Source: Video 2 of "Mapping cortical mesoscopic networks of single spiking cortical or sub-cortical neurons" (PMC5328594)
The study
The authors record spikes of single neurons in mouse cortex, thalamus and other sub-cortical sites while imaging calcium across the dorsal cortex of both hemispheres, and ask how one neuron's firing relates to wide-scale cortical activity.

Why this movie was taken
It is an example for one neuron in the right thalamus. It is not a single live event: it is a spike-triggered average over the 4290 spikes of Unit 33 (printed label), with the spike at time 0. Cortical excitatory neurons express a GCaMP calcium indicator (which variant, and whether this mouse was awake, is not stated). Left panel: map of both hemispheres in false colour, as fluorescence change (DF/F) relative to the 3 s before the spike; no colour bar is shown, but elsewhere in the paper red is higher and blue lower. Right panel: DF/F (%) over time in the green and red outlined regions, both in the left hemisphere. The printed clock runs from -3.00 to 2.97 s, about 0.03 s per frame.

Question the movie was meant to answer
Does cortical calcium change around the time this thalamic neuron spikes, and if so where, when and in which direction?

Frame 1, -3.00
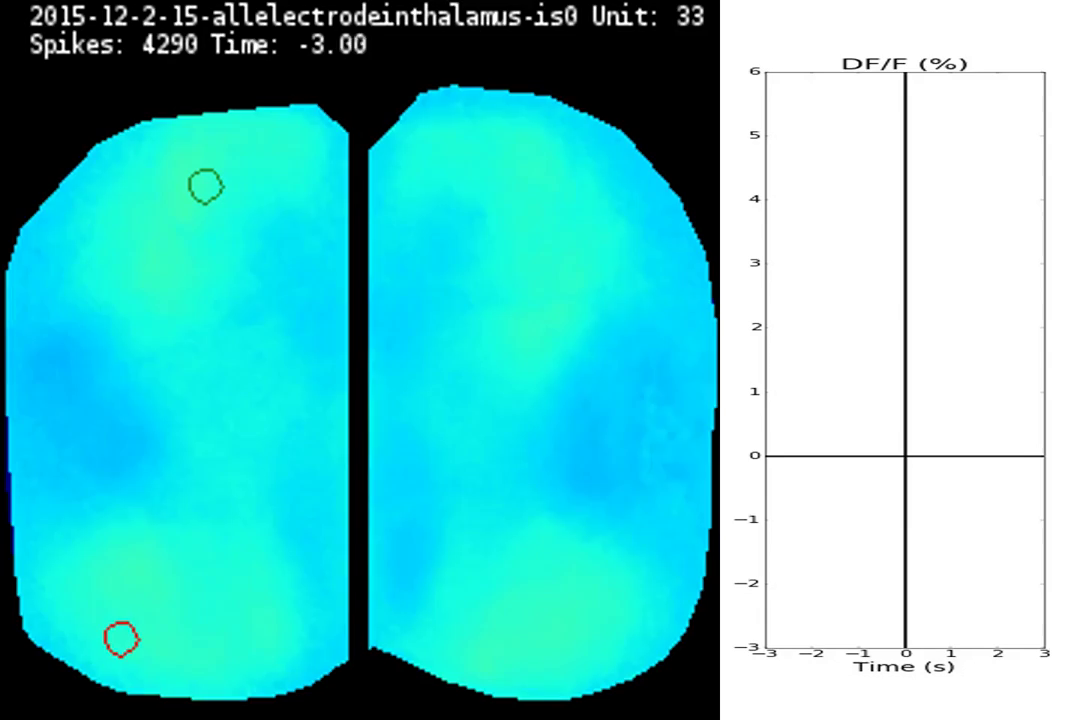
The system is the thalamocortical loop. Thalamic relay neurons excite cortical pyramidal cells and interneurons, and deep-layer pyramidal cells project back to thalamus, directly and through the inhibitory reticular nucleus. A thalamic spike can therefore lead cortical activity, follow it, or share a common driver with it, such as arousal. Here GCaMP in excitatory neurons reports calcium that enters largely as they fire, pooled over many cells and their processes, and it lags and smooths spiking. The movie asks what both hemispheres do, on average, around 4290 spikes of one right thalamic neuron; timing alone will not prove that it drives them.

Three seconds before the spike, cortex shows only weak regional differences. Calcium is slightly higher in anterolateral and posterior cortex, probably frontal-motor and visual areas if anterior is at the top, and lower in mid-lateral cortex, probably somatosensory, and along parts of the midline. The pattern is roughly mirrored across hemispheres, as expected from callosal connections and shared subcortical input. The two outlined regions, one anterior and one posterior in the left hemisphere, opposite the recorded neuron, have no traces yet. Without a colour bar I cannot tell which areas lie above or below baseline, so this faint map may be slow fluctuation or residual averaging noise.

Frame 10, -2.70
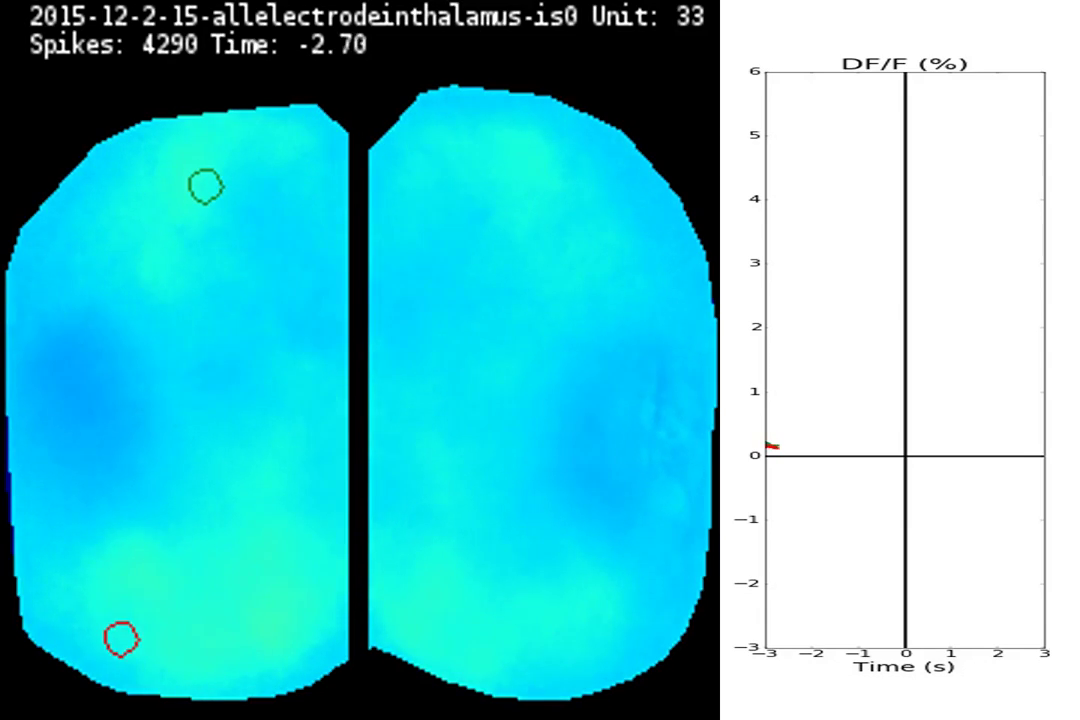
Cortical excitatory neurons show only a slow, very small drift, with nothing yet that looks like a response tied to the thalamic spike. Calcium eases down in anterolateral cortex of both hemispheres, while posterior cortex stays relatively high and the low strip beside its midline, probably retrosplenial, fades. Mid-lateral, probably somatosensory, cortex stays lowest.

The new traces update my earlier caution about baseline: both outlined regions sit slightly above it, slipping from roughly 0.2% to just over 0.1%, almost superimposed. If baseline is the mean of the three pre-spike seconds, this small excess must be offset by lower values before the spike.

The changes run smoothly from frame to frame and are roughly mirrored, so they are probably leftover slow, shared cortical fluctuation, smoothed by GCaMP kinetics, rather than camera noise. Slow haemodynamic changes could also contribute. At this size and this far from the spike, I would treat it as the background against which any real response must stand out.

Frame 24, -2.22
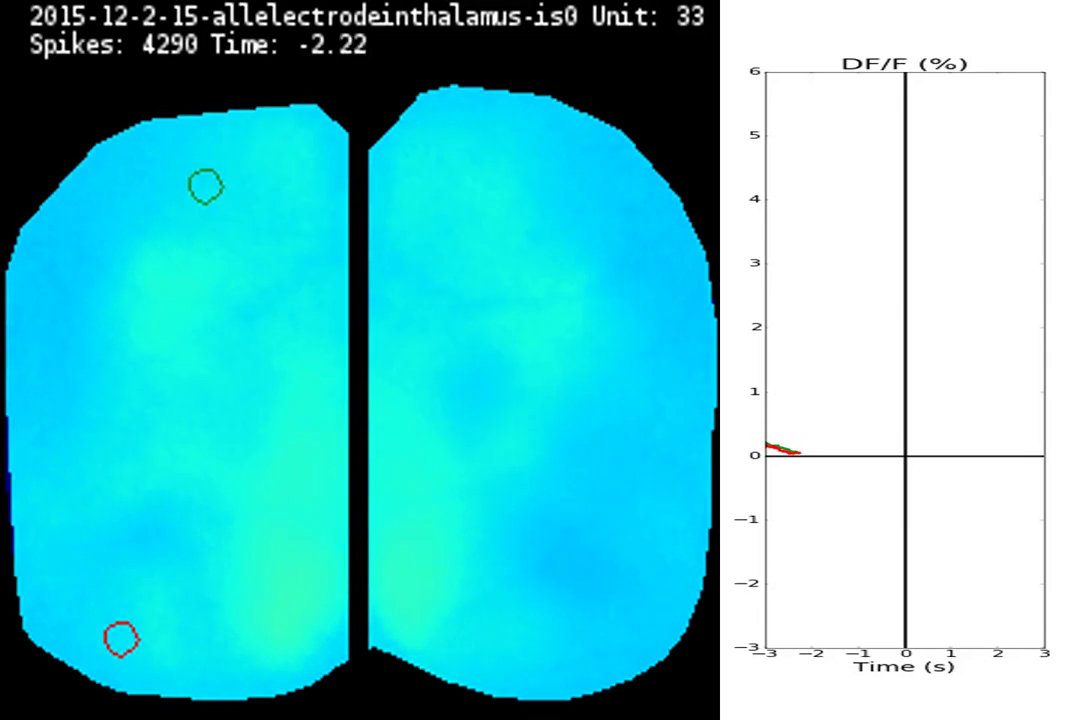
Cortical activity is still drifting rather than responding to the spike, but the drift now has a network-like layout. The relatively high posterior calcium retreats from lateral, probably visual, cortex and settles along the midline of both hemispheres, probably in retrosplenial cortex, the area that was low at the start. The left mid-lateral low largely fades, so somatosensory cortex no longer stands out as lowest, and weak lows appear posterolaterally, more clearly on the right. A small anterolateral patch persists on the left, with a fainter partner on the right.

In other mouse studies, medial areas share spontaneous activity through dense reciprocal and callosal connections, which could explain the paired strip; blood-volume changes near the large midline vein could also contribute.

Both traces keep sliding together to about 0.05%, so the two outlined regions are simply nearing baseline. Neither samples the midline strip. The slight medial and anterior brightening at the end is too brief to call a response.

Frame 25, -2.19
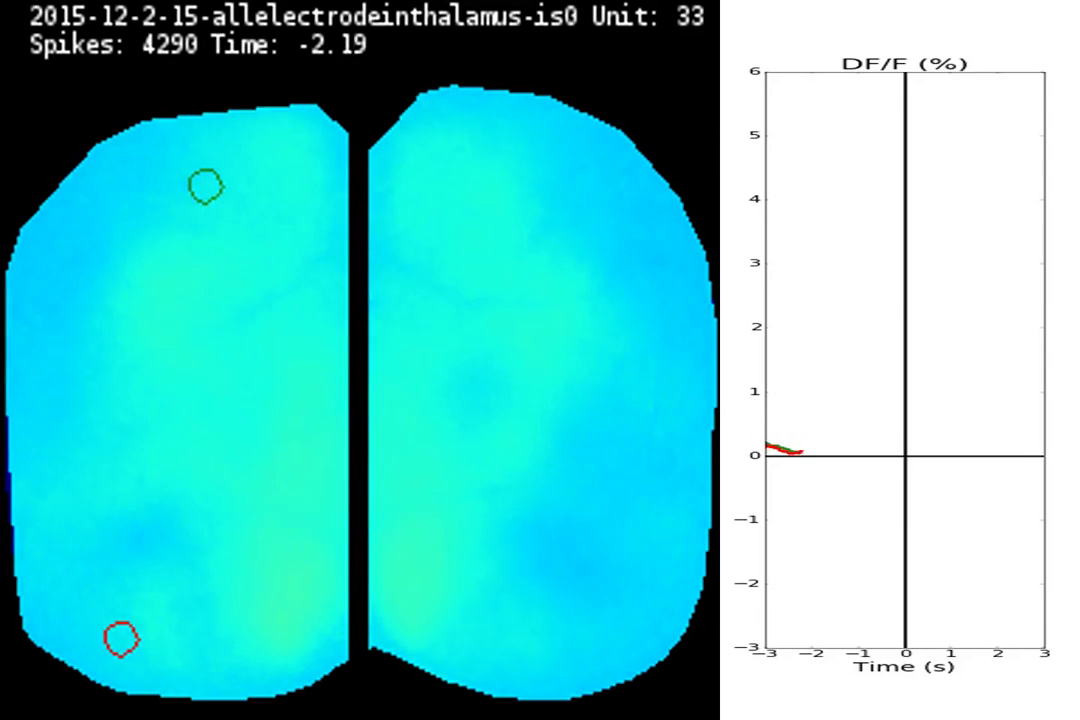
Excitatory calcium rises slightly and almost everywhere in both hemispheres, continuing the brightening I called too brief in the last note. More than nine-tenths of cortex gains in this single step, by about 0.02%. Mid-cortex and the midline gain about 0.03%, so the posterior midline strip now joins the frontal areas and the round low in right mid-cortex stands out less. Lateral cortex and the paired posterolateral lows rise too, by 0.01 to 0.03%, so the spreading band is largely the whole map lifting rather than a medial network switching on. Both traces stop falling and stay together slightly under 0.1%.

Thin oblique lines converging on the midline stay low as the tissue around them brightens. They are probably surface vessels, which lack GCaMP and cover the labelled cells beneath. A shared state such as arousal could lift so much cortex together, but a small common change in illumination, blood volume or averaging noise would look the same, and it fits a 0.03 s step better. Over two seconds before the spike this is still background, with no sign of a thalamic spike-linked response.

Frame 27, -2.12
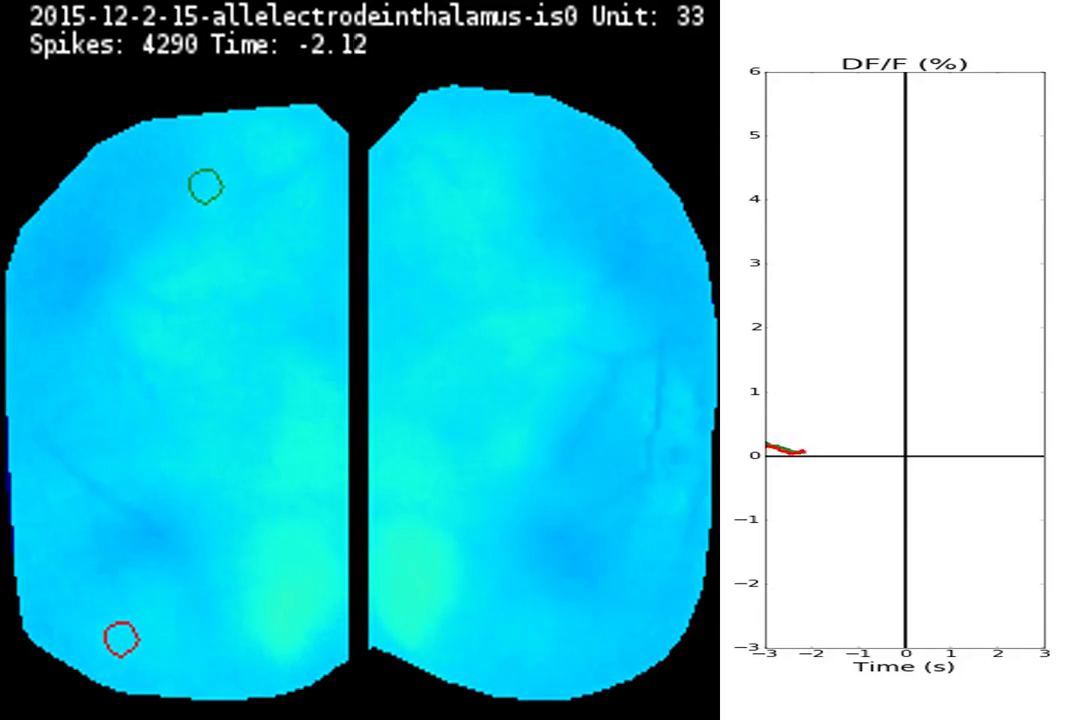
Cortex as a whole loses the small rise of the last note within 0.07 s, in both hemispheres together. Nearly every part falls, by about 0.04% on average and most in anterolateral cortex, about 0.07%. The paired posterior midline patches, probably retrosplenial, fall by about as much as their surroundings; they still stand out only because they started higher. The posterolateral lows persist on both sides. Both outlined regions stay slightly under 0.1%, because a change this small is hardly wider than the plotted lines.

This quick, nearly uniform reversal is hard to explain by neurons alone: common GCaMP variants usually take a hundred milliseconds or more to decay, so calcium clearance would struggle to erase the rise this fast everywhere. Fine, branched lines now emerge in right lateral cortex, with a fainter oblique one on the left. They look like surface vessels, whose edges appear in DF/F when the brain shifts slightly or vessel calibre changes. Residual pulsation or movement therefore probably contributes, and the rise and fall are best treated as background. The retrosplenial patches, which keep their lead over the rest of cortex, remain the better candidate for slow shared activity.

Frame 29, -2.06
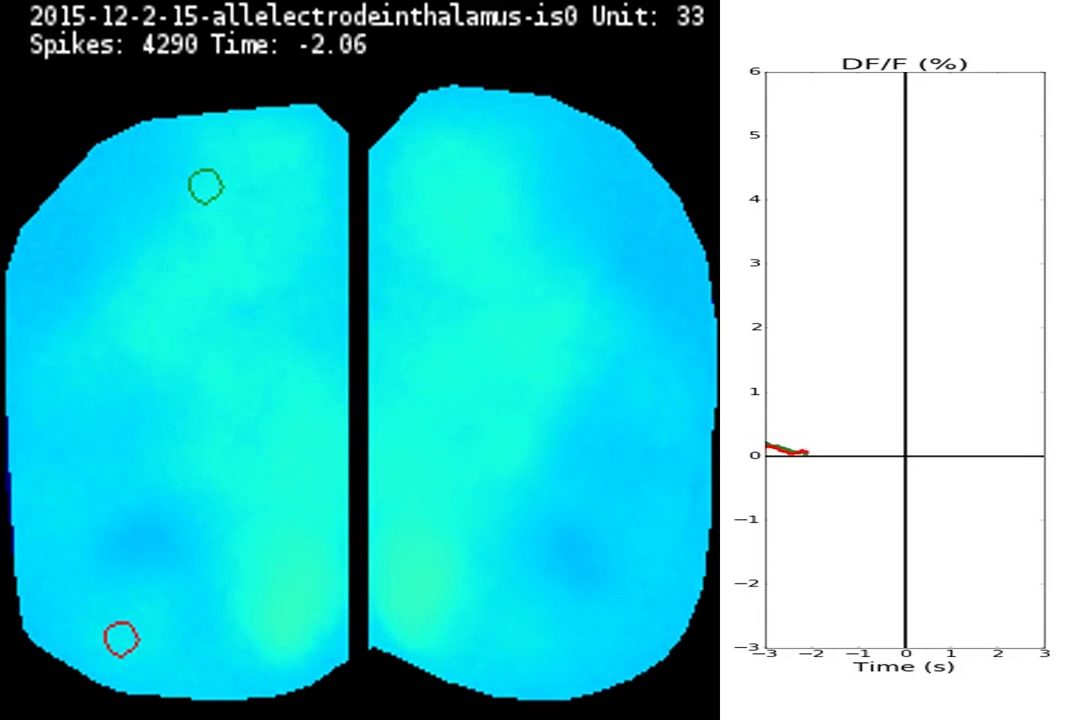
Cortex as a whole regains higher calcium within 0.06 s, in two successive steps, and the medial band again appears to run forward from the probable retrosplenial patches. Almost all of cortex gains, by about 0.03%. Anterolateral cortex gains most, about 0.05%, because it had lost most in the dip, and the posterolateral spots gain least. The return therefore mirrors the fall at -2.12 and is not a wave spreading forward from retrosplenial cortex. What persists through fall and return is the regional ranking: medial, parasagittal and retrosplenial cortex above the lateral margins and posterolateral spots.

The vessel-like lines in right lateral cortex fade as the signal returns. That pairing supports a vascular or movement contribution to the dip, so the medial-frontal elevation may be a slower shared state, briefly masked, rather than a brief rise. Alternatively, rise, fall and rise within about 0.15 s could be cardiac pulsation left in the average, or noise; one cycle cannot decide.

Both outlined regions barely change, staying together just above baseline. Nothing here yet suggests a link to the thalamic spike.

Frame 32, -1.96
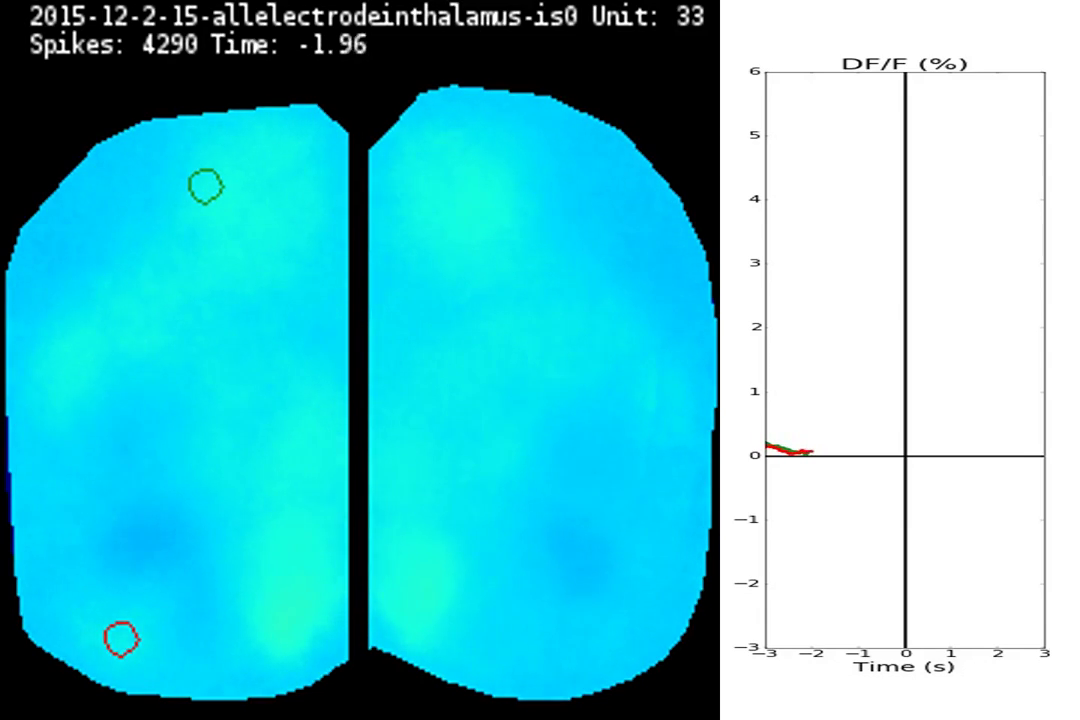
Medial and parasagittal cortex lose the extra calcium regained in the last note, declining in successive steps over about 0.1 s in both hemispheres. The probable retrosplenial patches shrink and dim slightly but outlast the band joining them to frontal cortex, where paired patches also persist. The decline therefore splits the medial band into separate posterior and frontal areas. Meanwhile left lateral cortex, probably somatosensory, becomes a small relative high, with only a faint right partner, while the left posterolateral low extends forward.

This stepwise loss, without the vessel-like lines seen at -2.12, fits falling excitatory activity filtered by GCaMP better than that earlier drop did. However, it weakens my idea that the whole band was a slower sustained state; only its frontal and retrosplenial ends still qualify. A second fall so soon also keeps residual pulsation possible, although averaging should cancel heartbeats unless spikes are locked to them.

Both outlined regions remain together below 0.1%, so this is still background, not an identifiable spike-linked response.

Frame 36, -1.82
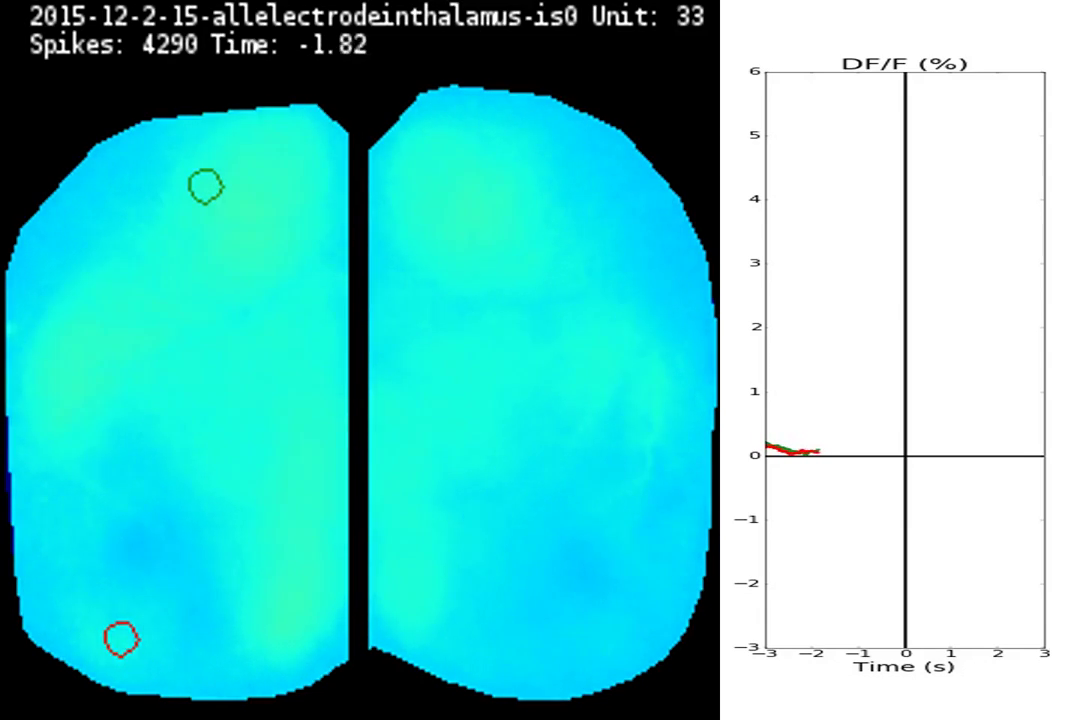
Excitatory networks in frontal, left lateral and retrosplenial cortex probably become slightly more active together, since calcium builds for about 0.1 s in these separate cores before the tissue between them follows. The frontal patches strengthen in both hemispheres, the retrosplenial strips extend forward, and the left lateral high, probably somatosensory, grows. The last step is the largest and joins them into one broad elevation that also takes in right mid-cortex. Anterolateral margins and the shrunken posterolateral lows lag, so the rise is not uniform. In other mouse studies, somatosensory and motor cortex excite each other reciprocally, which could account for the linked cores.

Vessel-like lines reappear in right lateral cortex as the signal rises, so my earlier pairing of these lines with dips does not hold. Slight movement or vascular change may still contribute, especially to the abrupt last step.

Both outlined regions stay near 0.1%; the anterior one only borders the left frontal core. Nearly two seconds before the spike, I still read this as background.

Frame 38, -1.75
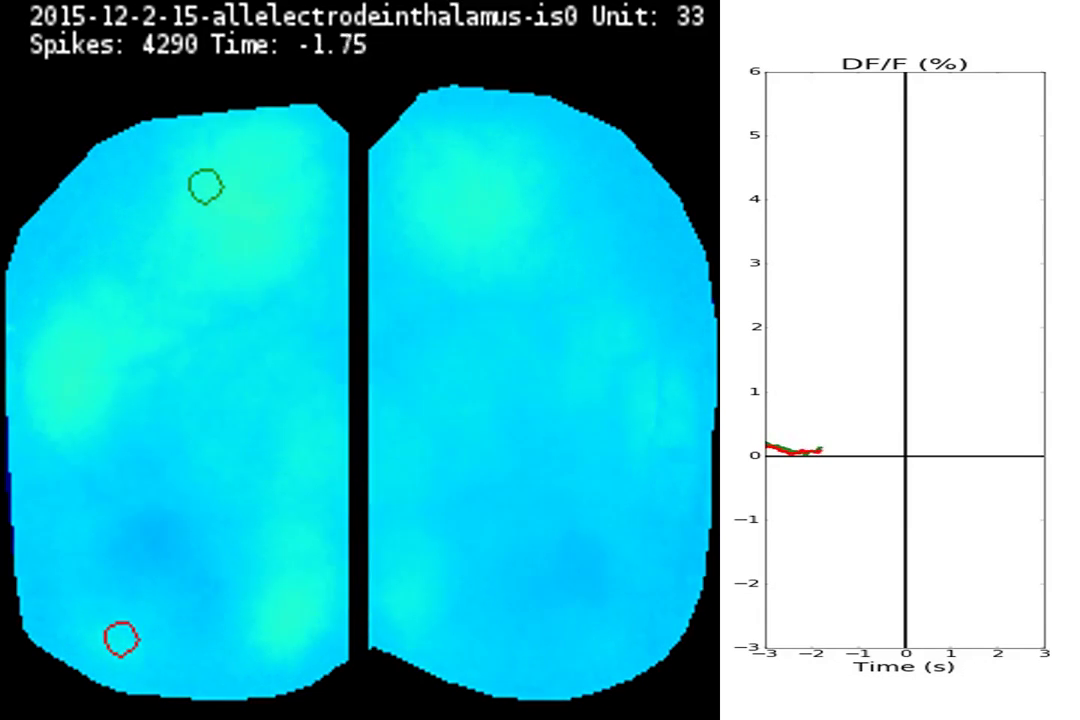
Frontal and left lateral (probably somatosensory) cortex keep most of their raised calcium while the rest of cortex drops. The tissue linking them barely changes at first, then falls in a single 0.03 s step in both hemispheres. Almost all of cortex loses something, about 0.04% on average, but the left lateral core loses only about 0.01% and the frontal cores about 0.02%. The retrosplenial strips lose 0.04 to 0.07%, nearly as much as the parasagittal bridge; their posterior ends remain visible only because they started high. The posterolateral lows persist.

GCaMP decay is too slow to explain this collapse well, so the broad linking of cores I reported at -1.82 may not have been neural: slight movement, illumination or blood volume could shift the whole map. The traces cannot settle it, since a change this small is hardly wider than the plotted line; the anterior one sits just over 0.1% and the posterior one is nearly flat.

The frontal and left lateral cores are better evidence for shared activity among connected areas. The lateral core is much weaker on the right, although sensory thalamocortical loops are classically considered unilateral (PMC8688809), so direct excitation by this right thalamic neuron is an unlikely source. I still see no spike-linked response.

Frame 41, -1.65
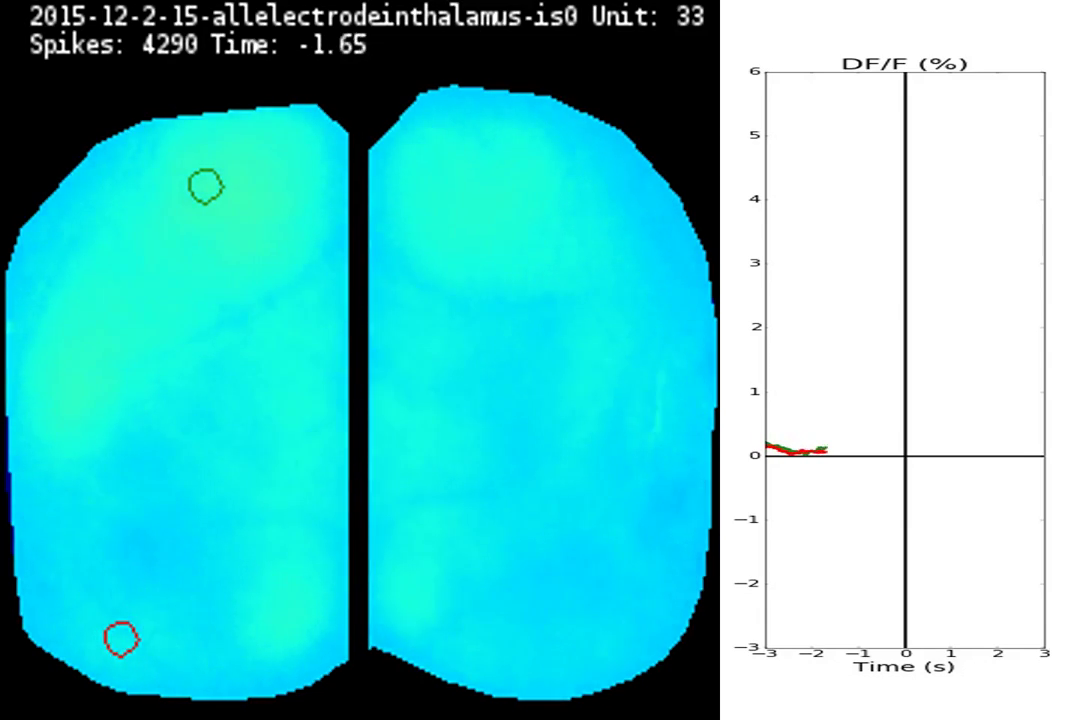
Frontal and left lateral (probably somatosensory) cortex now share one elevated band, so coactivity between motor and sensory areas is again plausible. The cores change little at first, apart from shrinking retrosplenial patches; then within about 0.07 s the left frontal and lateral cores join, the right frontal patch broadens and the medial strips recover in both hemispheres. The right lateral core remains weak, and posterolateral cortex stays lower.

The bridge's quick return makes its collapse at -1.75 look like part of a repeated fluctuation rather than a lasting separation of these areas. Dark vessel-like lines along the band's posterior edge, and a sharper line in right lateral cortex, keep pulsation or movement in play. The repeats are too irregular to assign to heartbeat.

The anterior outlined region now lies inside the band, yet its trace holds just over 0.1%, slightly above the posterior one. This regional difference is tiny, and I still would not link it to the thalamic spike.

